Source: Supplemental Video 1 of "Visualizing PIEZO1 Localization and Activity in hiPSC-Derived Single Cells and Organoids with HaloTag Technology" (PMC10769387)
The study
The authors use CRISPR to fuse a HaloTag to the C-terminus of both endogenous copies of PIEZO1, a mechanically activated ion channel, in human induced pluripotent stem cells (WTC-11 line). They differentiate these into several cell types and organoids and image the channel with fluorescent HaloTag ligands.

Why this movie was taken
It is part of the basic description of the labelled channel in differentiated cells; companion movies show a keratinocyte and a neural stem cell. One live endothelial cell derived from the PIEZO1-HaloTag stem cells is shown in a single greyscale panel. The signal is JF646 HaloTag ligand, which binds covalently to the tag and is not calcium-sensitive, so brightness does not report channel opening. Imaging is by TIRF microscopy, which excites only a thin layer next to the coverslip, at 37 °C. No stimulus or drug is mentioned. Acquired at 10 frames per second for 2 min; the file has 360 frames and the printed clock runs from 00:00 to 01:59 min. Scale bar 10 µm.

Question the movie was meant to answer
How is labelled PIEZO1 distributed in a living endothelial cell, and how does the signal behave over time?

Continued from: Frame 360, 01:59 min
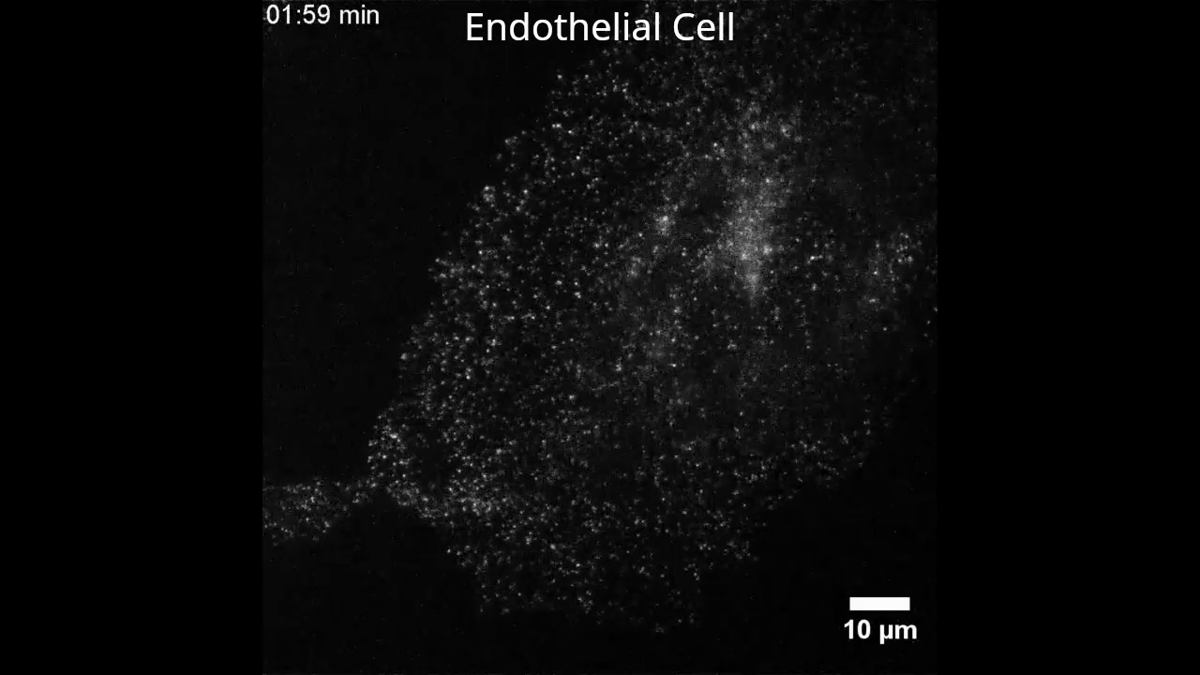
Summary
PIEZO1 is a trimeric channel that membrane tension can open. In this unstimulated endothelial cell, the endogenous channel is spread as many small puncta over the basal membrane, out to the margin and into a side process (00:00). Through 01:59 this broad distribution holds and the outline changes only locally, by a micrometre or two. Most peripheral puncta are redrawn within seconds, with no net drift. The signal spreads outward from each starting position over the first few seconds, as diffusion predicts and blinking in place would not, at an apparent rate of roughly 0.02 to 0.04 µm²/s. Vesicle turnover and some blinking remain possible. Such mixing would probably let a limited number of channels sample tension across the cell.

A slower population coexists with this. Roughly 8 to 20% of peripheral puncta hold one site for 10 s or more, far above chance. The group at the edge of the central haze lasts from 00:00 to 01:59 with changing brightness, and one peripheral punctum holds for over a minute. A group at a bulge in the margin was no longer distinct at 01:44. Puncta, haze and central patch dim steadily throughout, the haze to about a third of its starting signal and the patch and periphery to a little under half, with no compensating surface gain, so bleaching is likelier than export.

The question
The movie answers the question for most of what it can reach. Distribution is clear: every frame from 00:00 to 01:59 shows dense, separate puncta across the adherent surface, with diffuse signal and one intense patch centrally. TIRF cannot show the rest of the cell surface, and the identity of the internal signal is unconfirmed.

Over time the cell keeps stable coverage, gradual dimming, a mobile majority and a slow minority. This agrees with a companion movie of tracked endothelial puncta, where some wander over a micrometre or more in 10 s and others stay put, and with mouse liver endothelial cells, in which about 40% of tracks were immobile [PMC12820997]. The diffusion rate here is only a coarse average, a tethered channel cannot be told from a docked vesicle, and channel opening is not reported. One cell also cannot show how typical this is.

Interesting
1. The group at the haze edge outlasts its mobile neighbours. It could be a tether through which channels exchange, or an organelle. I am confident of its persistence but not its cause. Single-particle tracking with adhesion, actin and endosome markers would test this.

2. A dense band of PIEZO1 lies where the side process joins the cell body, about twice as bright as the adjacent membrane from 00:00 to 01:59. Local curvature, tension or adhesion might retain channels there, but a membrane fold or closer contact could also brighten it. I am confident of the band and unsure of enrichment. A membrane dye for normalisation, then actomyosin inhibition or patterned cell shapes, would help.

3. The central patch dims more slowly than the haze around it: by 00:59 it keeps about three quarters of its signal and the haze only about 60%. It loses its bright core mainly in the last 15 s. The patch may be a distinct pool, such as Golgi or retained dye, that sits higher in the TIRF field or bleaches differently. I am fairly sure of the difference and unsure of the cause. Golgi and ER markers, untagged cells given JF646, and varied laser power would separate these.

